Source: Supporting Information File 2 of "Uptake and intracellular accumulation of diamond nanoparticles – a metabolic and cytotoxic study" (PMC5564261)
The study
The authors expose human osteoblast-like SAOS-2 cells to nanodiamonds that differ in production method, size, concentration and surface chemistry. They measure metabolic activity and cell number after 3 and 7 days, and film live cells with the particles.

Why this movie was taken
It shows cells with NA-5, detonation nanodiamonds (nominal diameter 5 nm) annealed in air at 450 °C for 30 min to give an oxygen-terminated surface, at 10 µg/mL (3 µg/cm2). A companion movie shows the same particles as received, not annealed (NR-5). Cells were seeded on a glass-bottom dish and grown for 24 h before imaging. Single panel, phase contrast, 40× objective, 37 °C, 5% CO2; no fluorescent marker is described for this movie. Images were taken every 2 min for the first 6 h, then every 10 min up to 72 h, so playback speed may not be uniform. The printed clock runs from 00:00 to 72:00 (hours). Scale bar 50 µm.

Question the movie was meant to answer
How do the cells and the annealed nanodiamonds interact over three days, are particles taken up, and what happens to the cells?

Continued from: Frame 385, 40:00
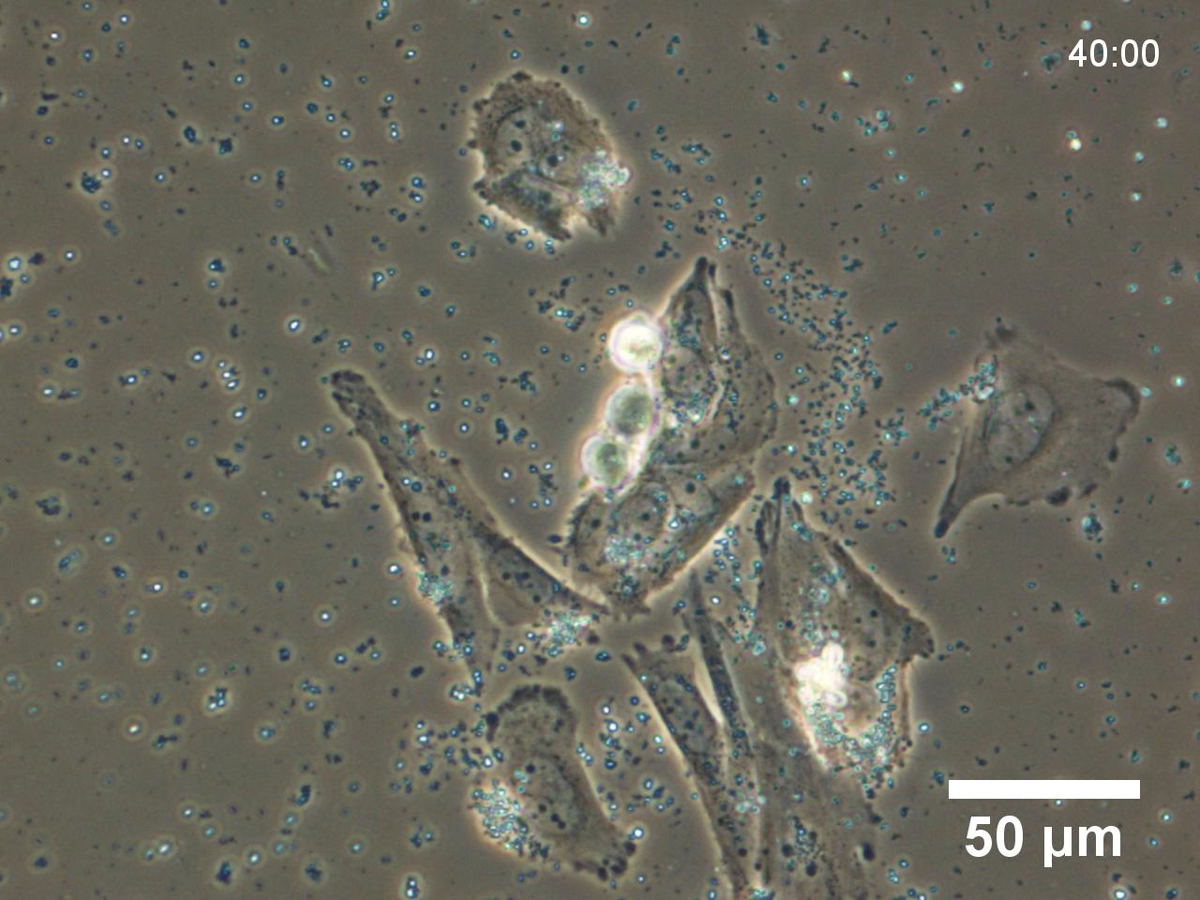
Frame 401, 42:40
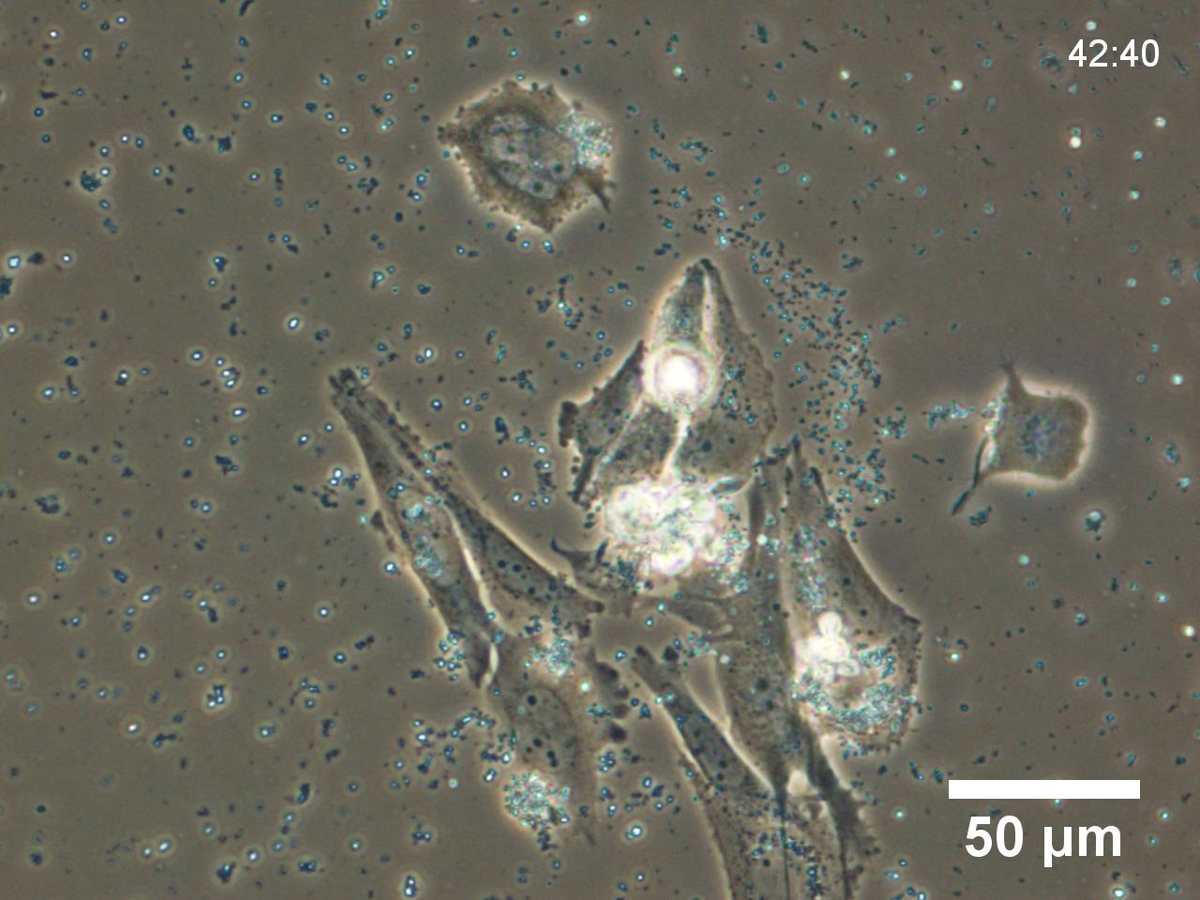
A second death probably begins here: the central cell that carried agglomerates beside its nucleus is still flat at 42:10, but by 42:40 it has collapsed into a refractile mass of blebs with thin retraction strands. Mitotic rounding usually gives a smoother sphere, so this abrupt, multi-lobed contraction fits apoptotic blebbing, in which caspase-activated ROCK typically drives actomyosin to tear the cortex from the membrane. An overlapping neighbour may be included. The cell's particle load makes toxicity worth asking about but does not show cause.

Just above, the two refractile lobes flatten into spread cells by about 40:50, supporting the fresh-division reading. The lasting sphere stays round and shifts over its neighbours, so it is poorly anchored. The wedge shrinks from about 41:50 to a compact, haloed body still tethered by thin processes, either entering mitosis or losing adhesion. The lower companion ruffles forward to meet the spindle pair, its agglomerate clump trailing at the rear. The earlier apoptotic knot dwindles slightly; its clearance is unproven.

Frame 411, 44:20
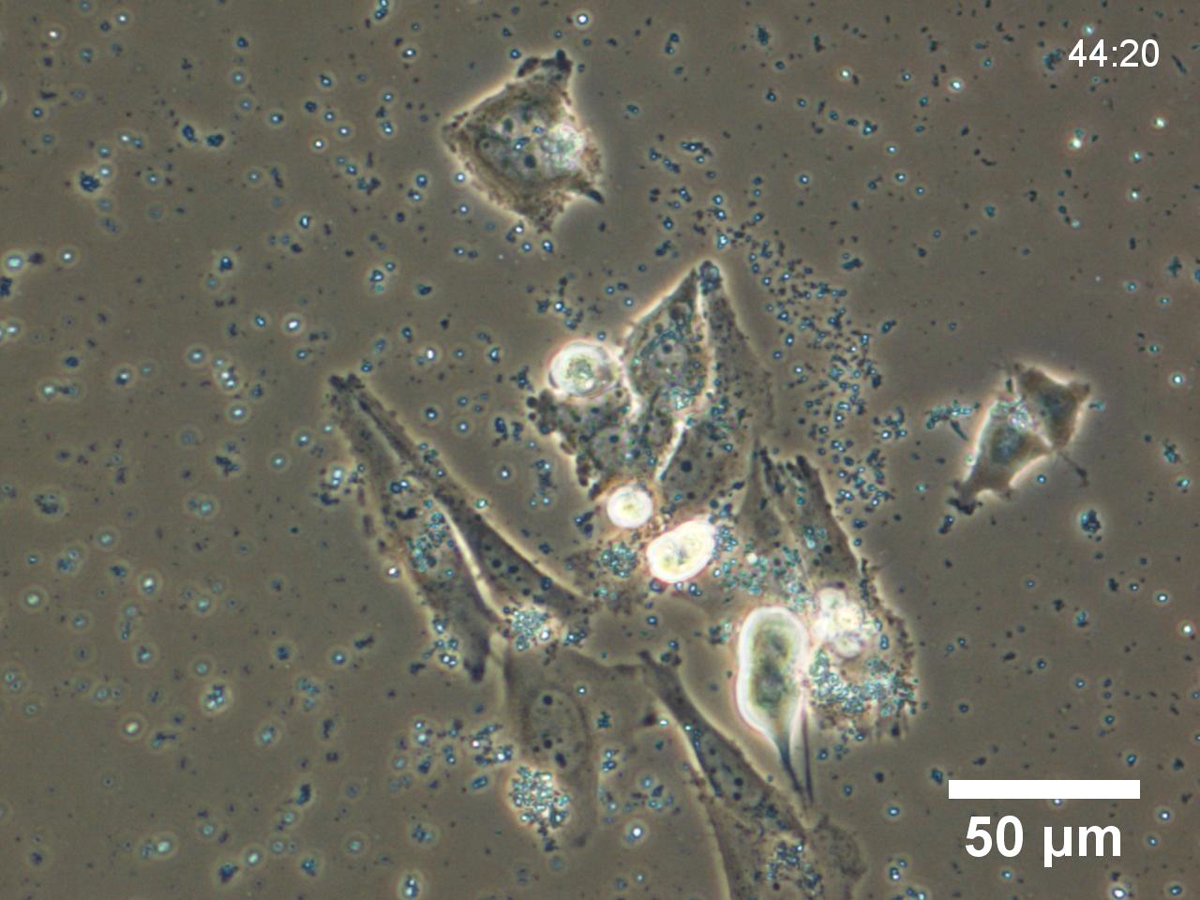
Division and death separate clearly here. The lone wedge completes rounding by about 43:30, pinches into two lobes at 44:10 and by 44:20 is two angular cells sharing a border, so its earlier shrinkage was mitotic preparation rather than lost adhesion. Agglomerates lie along that border, so this particle-bearing cell could still divide and its daughters respread quickly.

The blebbed central cell instead condenses by 43:30 into two small, intensely refractile bodies that stay unspread, leaving agglomerates on its former footprint. This strengthens the apoptosis reading, though compact sister cells are not excluded.

Beside the older apoptotic knot, a flat elongated cell retracts by 43:00 into a smooth, tethered body. It carries a faint transverse bar at 43:30–44:00, probably a metaphase plate, and at 44:20 has a waist between two dark masses, so it is in anaphase or early cytokinesis. Its thin tethers are probably retraction fibres.

The lasting sphere shifts roughly 25 µm to the cluster's edge between 43:30 and 44:00, exposing a spread neighbour beneath, which confirms weak anchorage. Its dimmer, textured interior at 44:20 may signal the start of flattening.

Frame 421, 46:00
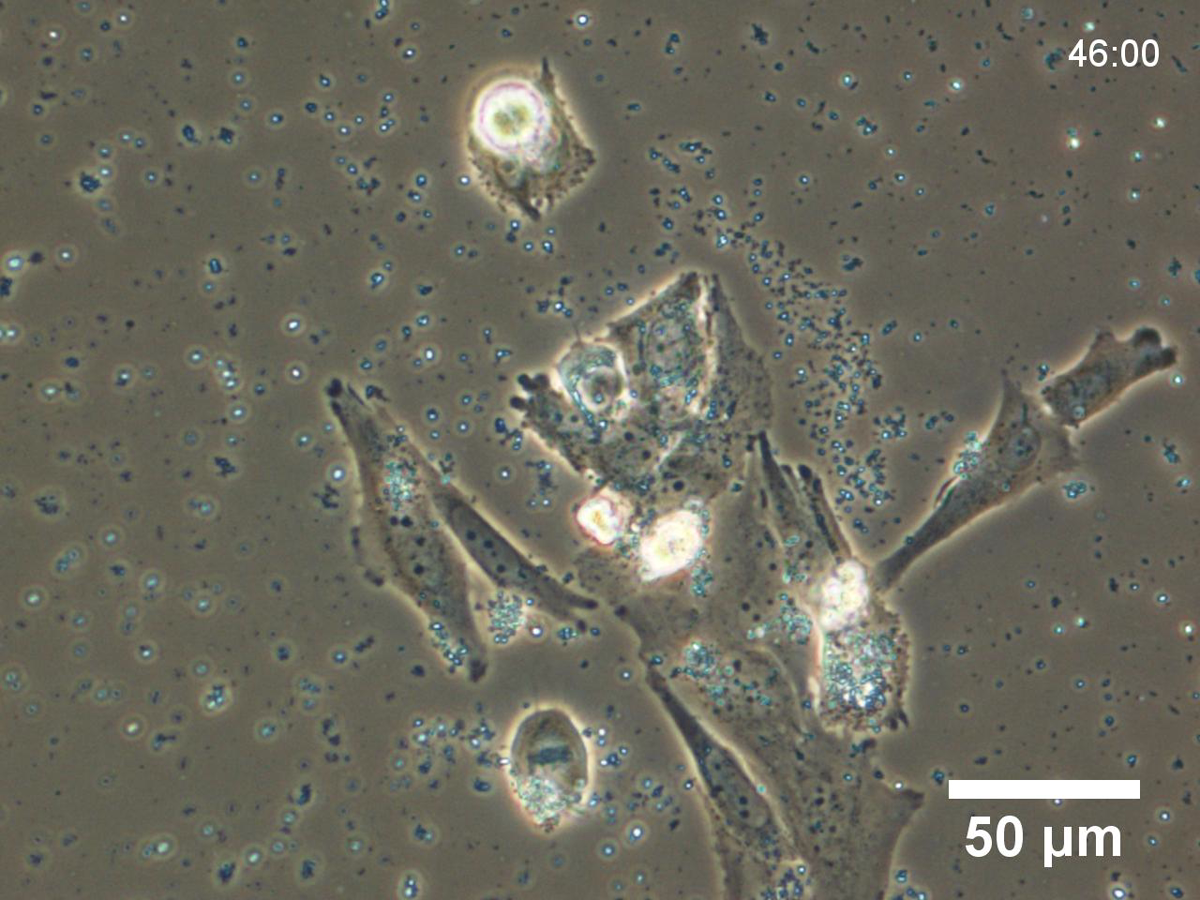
Two more cells pass through mitosis with their cargo in place. The lower companion is still flat with a nucleus and nucleoli at 45:10, then contracts as its chromatin turns granular by 45:30, and by 45:50–46:00 carries a dark bar across an oval body, a metaphase plate seen edge-on. Its agglomerate clump stays with it at one end through rounding, strengthening the case for uptake or very firm attachment; the load has not blocked chromosome alignment. The waisted cell near the older knot is cleanly split in two by 44:30, and both daughters flatten by about 45:10, so its division is confirmed.

The top colony becomes a sphere above a flat, particle-bearing body between 45:40 and 46:00, so two cells probably overlap there and one is rounding, perhaps for division. The wedge's daughters, now elongated, crawl apart, one reaching the cluster.

The long-lasting sphere finally loses its halo by 44:50, probably spreading, although its persistent circular outline also allows enclosure by a neighbour. The bright central bodies stay unspread and the smaller becomes lobed, further supporting apoptosis.

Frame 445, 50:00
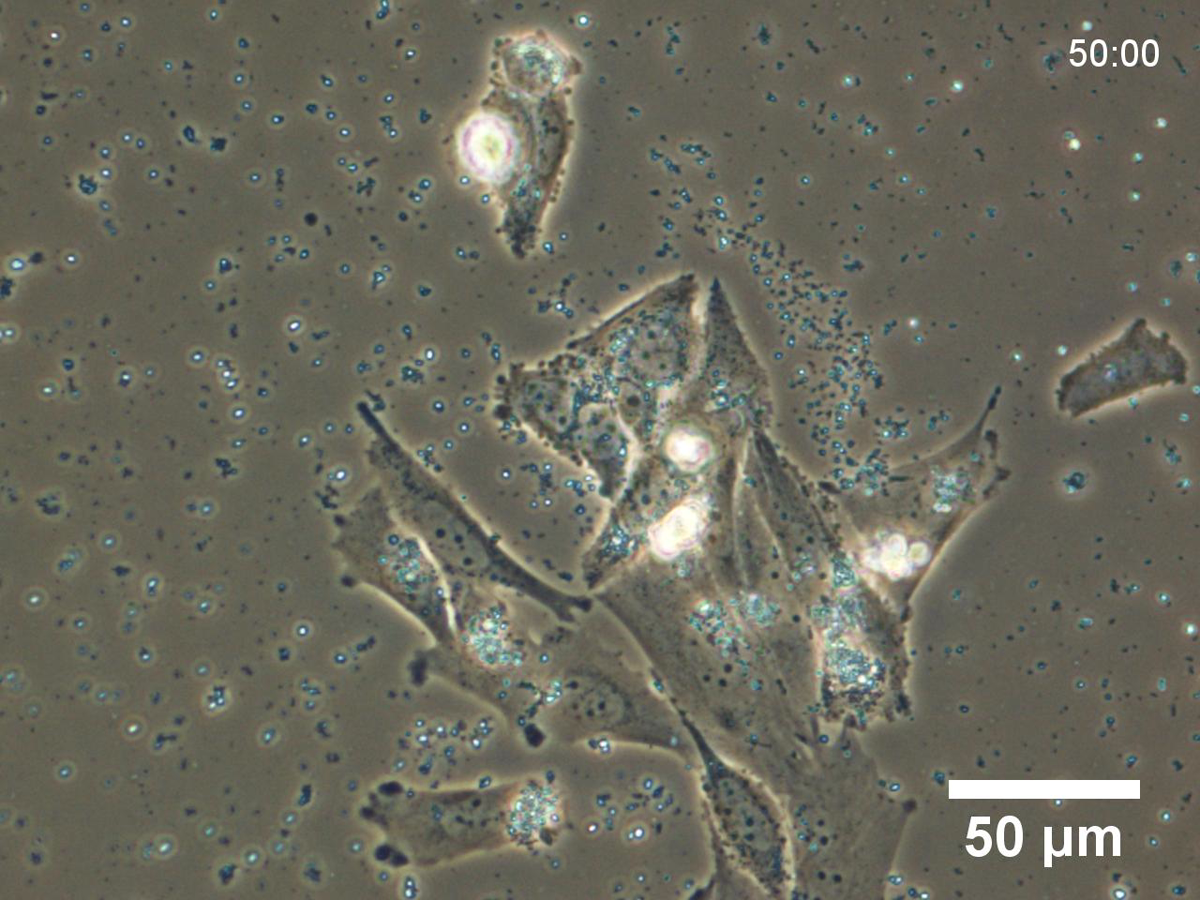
The metaphase cell pinches in two by 46:30, and its agglomerates are shared unequally. The clump sat beyond one face of the chromosome plate, and after cytokinesis the daughter on that side carries nearly all of it, while its sister crawls to the cluster almost clear. Division can thus dilute the load in one lineage, whether the clump is internal or surface-bound; uneven inheritance of nanoparticles is also reported in other dividing cells (PMC7671523).

In the neighbouring pair, the particle-laden cell rounds by 46:50, pinches into two lobes at 48:10 and leaves two spread cells by 49:20, so another loaded cell divided. The lower one now overlies the abandoned patch, so its particles may not be inherited.

The long-lasting sphere's circular outline fades by about 48:00 among flat, nucleated cells, favouring delayed spreading over enclosure. The wedge's daughters separate fully.

The top colony's sphere becomes two lobes at 46:30; one daughter flattens at once and the other stays round until about 49:00. The second sphere there at 47:20 is not its sister: a flat nucleated cell rounds up between 46:50 and 47:00 and remains refractile. The bright central bodies never spread. The smaller one shifts about 30 µm, and the older knot, now beaded, moves with a wedge daughter; both are probably carried on living cells, without proof of engulfment.

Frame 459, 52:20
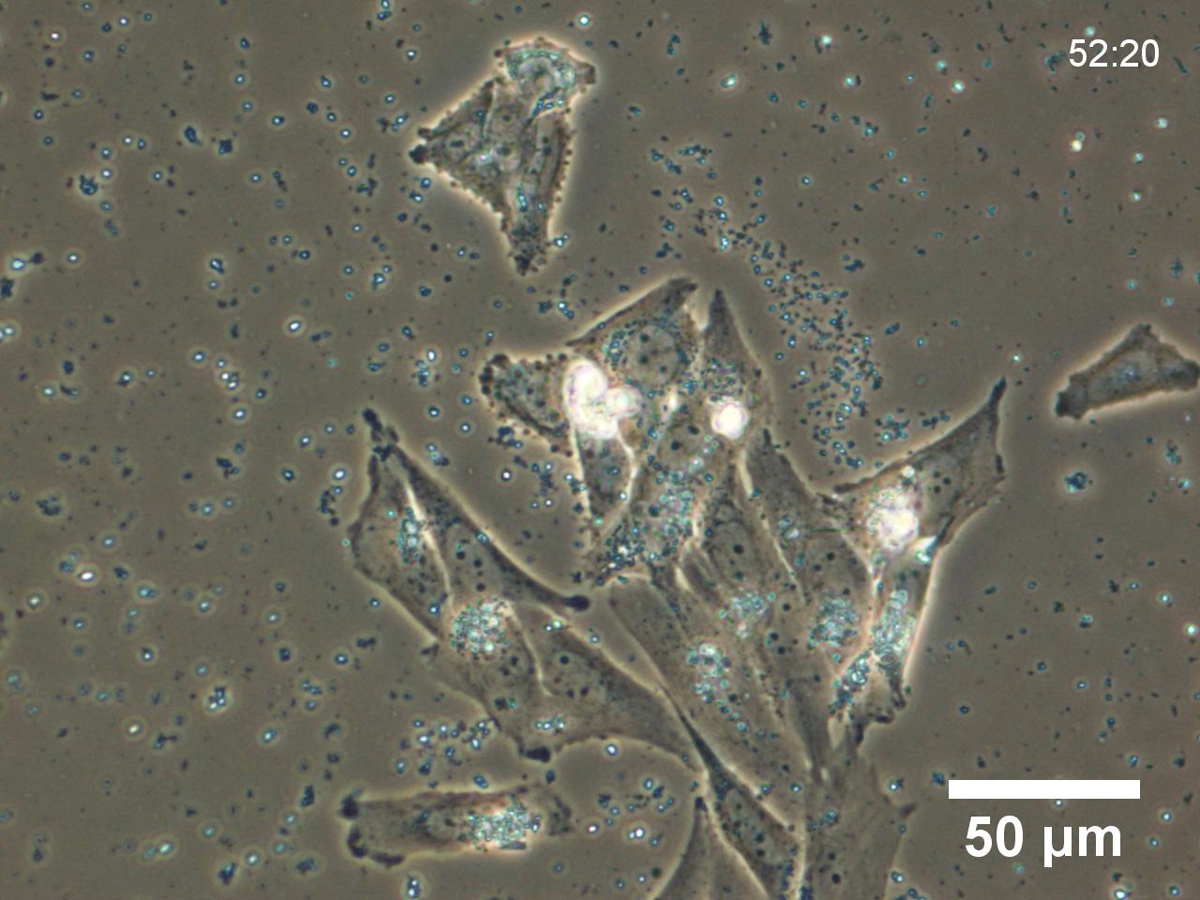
Two kinds of rounded cell now separate clearly. In the top colony, the remaining sphere is still refractile at 50:50 but flattens by 51:10 and forms a tapered, knobby-edged sheet by 52:20. It had been round since about 47:00, so it was viable and slow to readhere. No clear furrow was visible while it was round, so I cannot say whether it divided; faint internal borders and several nuclei show that more than one cell lies there.

The bright central bodies still do not spread. The larger swells or turns, then shifts roughly 23 µm between 52:00 and 52:20 as a multi-lobed mass, uncovering a flat, particle-bearing cell. This fits fragmenting apoptotic remains loosely carried by moving neighbours.

The loaded daughter below the cluster extends cytoplasm beyond its agglomerate clump, which now sits within the cell's outline rather than at its end. Several elongated cluster cells also keep compact clumps near their nuclei as they slide and align. Both favour uptake, probably into endosomes or lysosomes, though surface attachment remains possible. On the right, a loaded cell narrows behind a bright edge, suggesting retraction.

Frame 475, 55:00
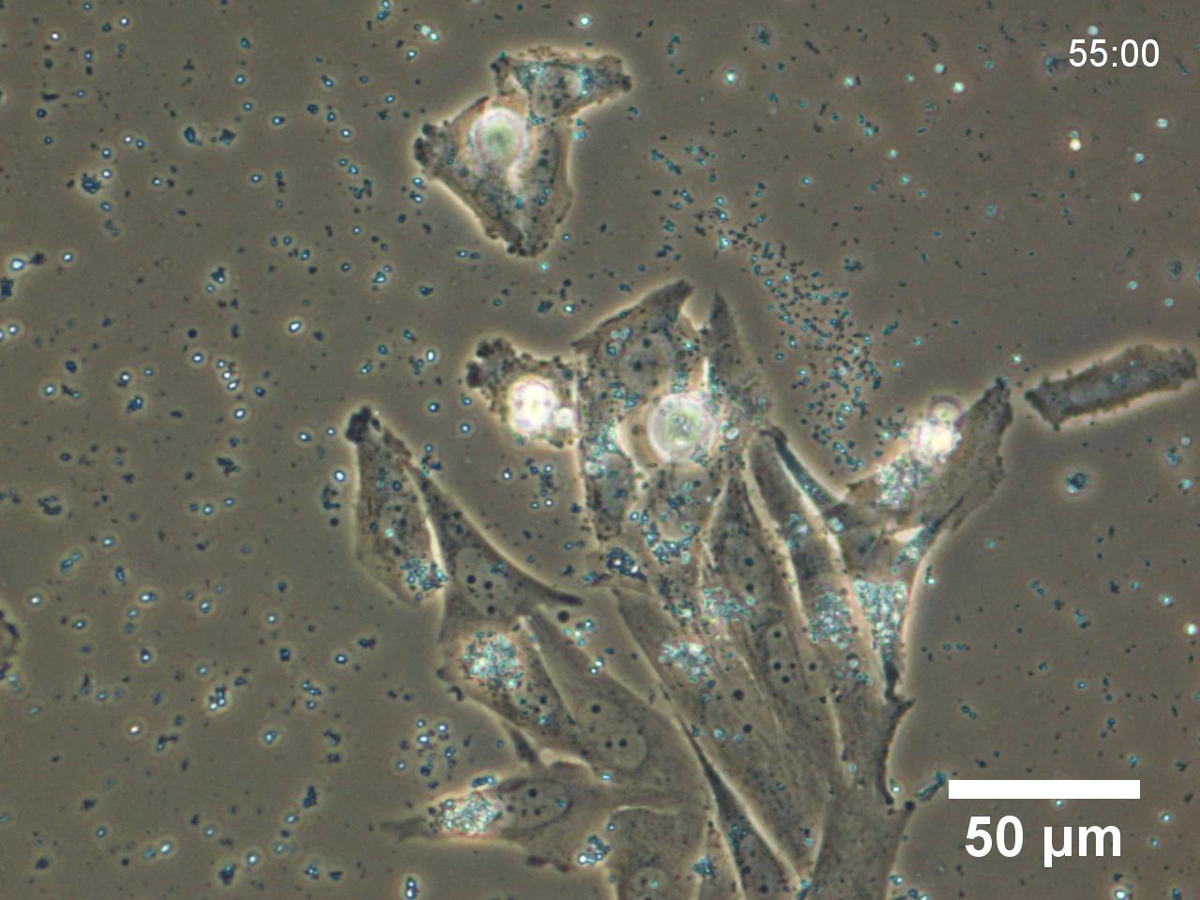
Dead material is shaken loose while living cells apparently keep entering mitosis. The smaller bright body slips off the cluster by 52:50, crosses open glass to the top colony by 54:10 and is gone by 54:30. The larger mass also leaves the cluster, then returns onto a knobby-edged cell. Both are thus unanchored remains; for the smaller one, drifting or floating away replaces my idea of transport on living cells, and engulfment is ruled out at least until it disappears from view.

A flat central cell becomes a round body with coarse, dark contents by 54:10, probably condensing chromatin, then a smooth, haloed sphere by 55:00. A top-colony cell, still flat with a nucleus at 54:30, is spherical by 55:00. Smooth, rapid rounding fits mitotic entry, but neither has divided.

The loaded daughter below reverses polarity, spreading a front into the cluster and drawing its far end into a tail. Its agglomerates now trail the nucleus but stay within its outline, further supporting uptake.

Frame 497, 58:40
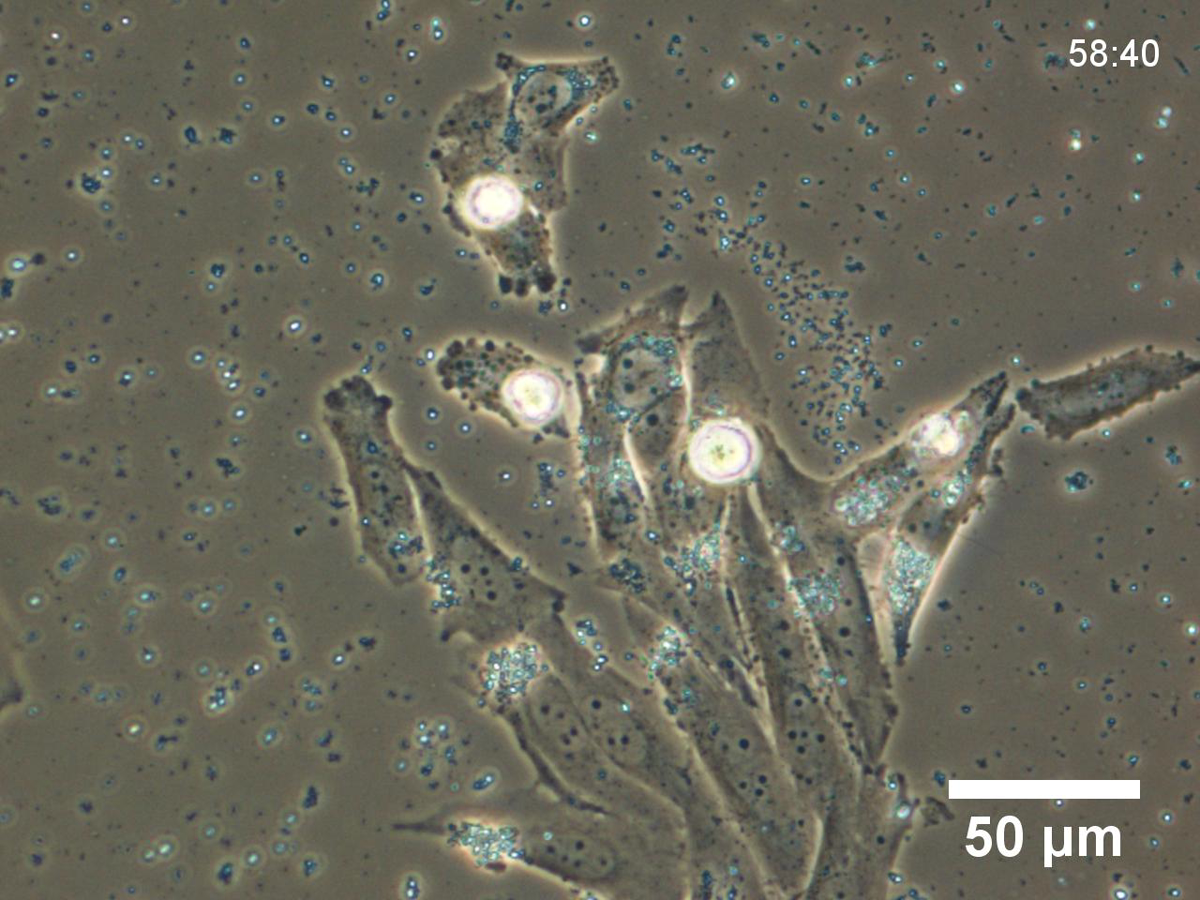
Nanodiamond uptake gets its strongest support yet. In the cluster's top cell, agglomerates that lay loosely around and over the nucleus at 55:00 form a ring hugging it by 57:30–58:00 and largely avoid the nucleus itself, and the top colony's upper cell keeps its grains packed against its nucleus throughout. Surface grains need not do that, but endosomes and lysosomes do in other cells, where dynein carries them inward along microtubules. Phase contrast still cannot prove they are inside.

The top colony's sphere elongates by 55:40 and pinches into two lobes by 55:50, probably cytokinesis. The lobes remain distinct at 57:20 but turn and shift, so the single refractile sphere seen from 57:40 is probably the same pair viewed end-on; furrow regression is not excluded. Either way, these sisters have not spread.

The central sphere remains round and undivided, sliding roughly 10 µm over its neighbours, so mitosis is now delayed or the cell is detaching.

The larger bright mass becomes smoother and rounder while staying with the knobby cell, making fragmentation less certain than I suggested. The old knot on the right becomes more compact within a living cell's outline, consistent with engulfment but not proof.

